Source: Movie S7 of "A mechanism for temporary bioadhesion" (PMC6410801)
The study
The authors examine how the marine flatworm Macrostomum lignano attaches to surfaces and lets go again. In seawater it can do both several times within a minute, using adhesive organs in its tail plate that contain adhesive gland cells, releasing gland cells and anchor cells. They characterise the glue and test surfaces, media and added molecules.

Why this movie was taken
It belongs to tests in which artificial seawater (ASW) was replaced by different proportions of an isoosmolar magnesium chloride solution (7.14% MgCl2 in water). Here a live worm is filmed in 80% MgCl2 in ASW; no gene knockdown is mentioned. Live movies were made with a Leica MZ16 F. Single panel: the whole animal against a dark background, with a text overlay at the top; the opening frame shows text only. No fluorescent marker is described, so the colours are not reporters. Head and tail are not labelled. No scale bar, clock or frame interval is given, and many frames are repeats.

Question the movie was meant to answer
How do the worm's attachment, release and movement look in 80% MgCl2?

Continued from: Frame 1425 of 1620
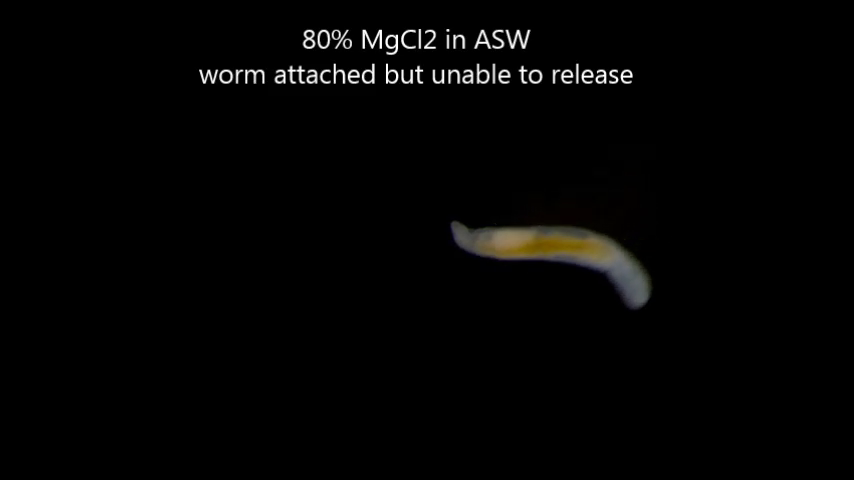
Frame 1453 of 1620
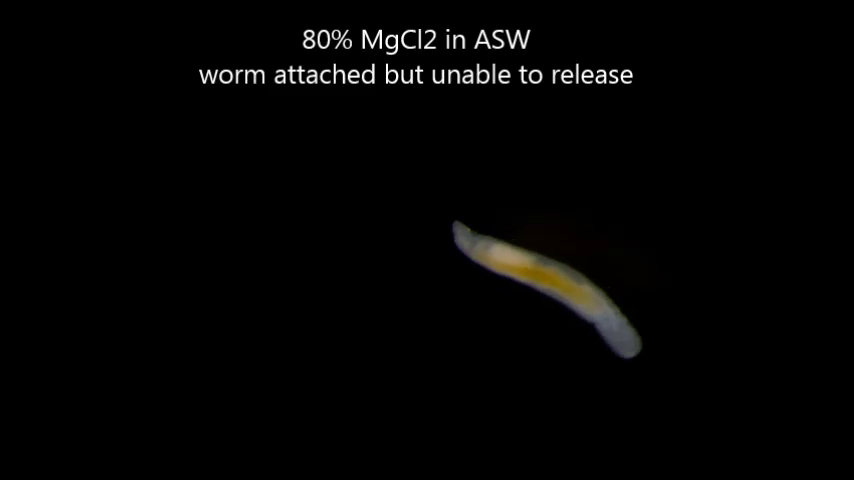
The second worm follows its head bend with the trunk, then slows, and the glue still holds. The bend does not last: the head soon eases outward while the front and middle trunk take up a broader curve and swing fastest. This again fits longitudinal muscles of the inner flank shortening further back as those near the head relax, perhaps with ciliary thrust helping. The trunk then almost stalls while the head bends inward again and straightens, and only a little more turning follows. A second head bend followed by so little rotation suggests that some head movements are probing rather than full turning commands, though a weaker trunk response under high Mg2+ is also possible.

The tail plate turns by about 10 degrees around its almost fixed tip while the trunk turns by about 20, so the hook opens but remains clear. Plate and hinge therefore share the rotation about equally. The adhesive organs are probably pulled closer to the plate's long axis, with no visible release.

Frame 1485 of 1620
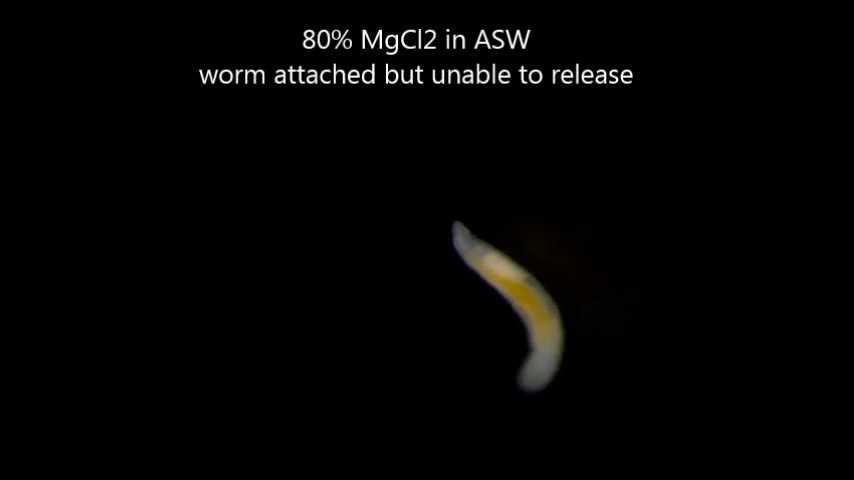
The second worm turns its next head bend into a true turn in the same direction, with the tail still glued. The head flexes toward the inner flank, then the curve reaches the front trunk while the rear trunk nearly keeps its old line. Only then does the trunk swing, and the head curls further inward again at the end. This order supports longitudinal muscle activation passing backward from head to trunk. It also weakens my suggestion that high Mg2+ had dulled the trunk's response: the trunk still answers a strong, maintained head bend, so the smaller bends were more likely probing. The head blurs slightly, so it probably tilts out of focus, and any body shortening remains uncertain.

The tail plate turns by about 10 degrees around its fixed tip while the rear trunk turns by about 20. The hook opens further but is still about 25 degrees at the end, so plate and hinge again share the rotation. Any pull on the adhesive organs probably runs closer to the plate's axis than before, and release is still absent.

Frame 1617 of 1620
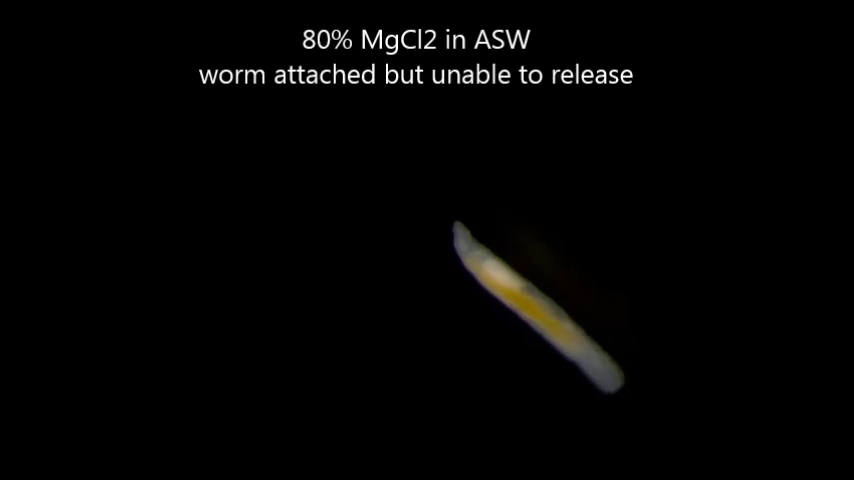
The second worm finishes its turn, then reverses for the last time in the movie, and its tail is still glued. The head's curl carries the trunk a little further before the head swings out toward the opposite flank. The rear trunk keeps its line until the worm is nearly straight and slightly longer; only then does the trunk swing back, slowing toward the end. This again fits inner-flank muscles relaxing from the head backward, perhaps with outer-flank contraction or ciliary thrust.

The tail's hook opens a little, then returns as the trunk swings back. The plate follows with a smaller turn around its fixed tip, so plate and hinge share even this modest swing; a passive hinge fits, but muscle tone in the tail is not excluded.

In both worms, steering and a holding bond persist in 80% MgCl2 without the animal getting free. A selective failure of release signalling, secretion or glue chemistry remains most plausible, but the movie cannot choose between them, and initial attachment was not filmed.

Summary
*Macrostomum lignano* grips with its tail plate. Adhesive gland cells secrete glue through anchor cells, and releasing gland cells are thought to free the bond. Without a clock, I give frame numbers. After the title card (61), one worm swings about its fixed tail (257–649), turning through roughly half a circle. By 845 a second worm with a strongly pigmented gut has replaced it, also tethered. It elongates (897), then makes repeated turns in which the head usually bends first and the trunk follows (909–1049), probably through longitudinal muscles shortening progressively from front to back, perhaps with ciliary thrust. It loops around its anchor twice (1137–1213), unwinds (1349), probes with its head during a stepwise turn (1385–1485), and reverses once more (1617). The tail stays close to one place, with one exception: during the second loop (1153–1213) the plate swings round and its tip ends roughly a sixth of a body length from its earlier position. A small glued patch may have served as a pivot, or some adhesive organs may have let go or re-attached. Neither worm gets free.

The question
The movie answers partly. Movement is clear: both worms bend and swing actively in 80% MgCl2 (257–649, 845–1617), so general paralysis does not explain the hold. That matters because undiluted 7.14% MgCl2 is used to relax this species (PMC4890501). Attachment is clear as a maintained state, but its onset was not filmed. Release of the whole animal is absent throughout; partial release at 1153–1213 cannot be excluded. "Unable to release" is the authors' caption (61); the movie supports it but cannot show that a worm tried, nor separate blocked release signalling or secretion from altered glue chemistry. There is no seawater control, known duration or other MgCl2 proportion in it, and only two worms. Two companion movies help: in S8, worms relaxed by 1-phenoxy-2-propanol still let go, so relaxation alone need not block release; in S9, a moving worm in arginine and lysine stays tethered, which makes altered glue chemistry credible for MgCl2 too.

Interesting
First, turns usually start at the head and pass backward (953, 981, 1485), with an exception at 1385, when the trunk kept an even pace whatever the head did. This could mean sequential nervous recruitment of muscle; ciliary drag is the alternative. I am fairly sure of the order, less of the cause. Tracking body curvature in seawater and MgCl2, with calcium imaging of muscle and cilia inhibited, would test it.

Second, how the tail bends varies. In a large swing the region ahead of the plate takes most of the rotation (1349), in the next it takes almost none (1385), and later plate and hinge share it (1453–1617). A passive hinge is possible but not shown; in S8 a relaxed worm keeps a bent tail plate even after letting go, so the hook need not come from anchoring. Close-up filming showing which adhesive organs hold would test both this and the pivot at 1213.

Third, steering persists while release is absent, suggesting that release is more sensitive to high Mg2+ or low Ca2+, Na+ or K+ than locomotion is. This is tentative. Varying each ion separately, returning worms to seawater, and imaging releasing gland secretion could distinguish a secretion block from altered glue chemistry.

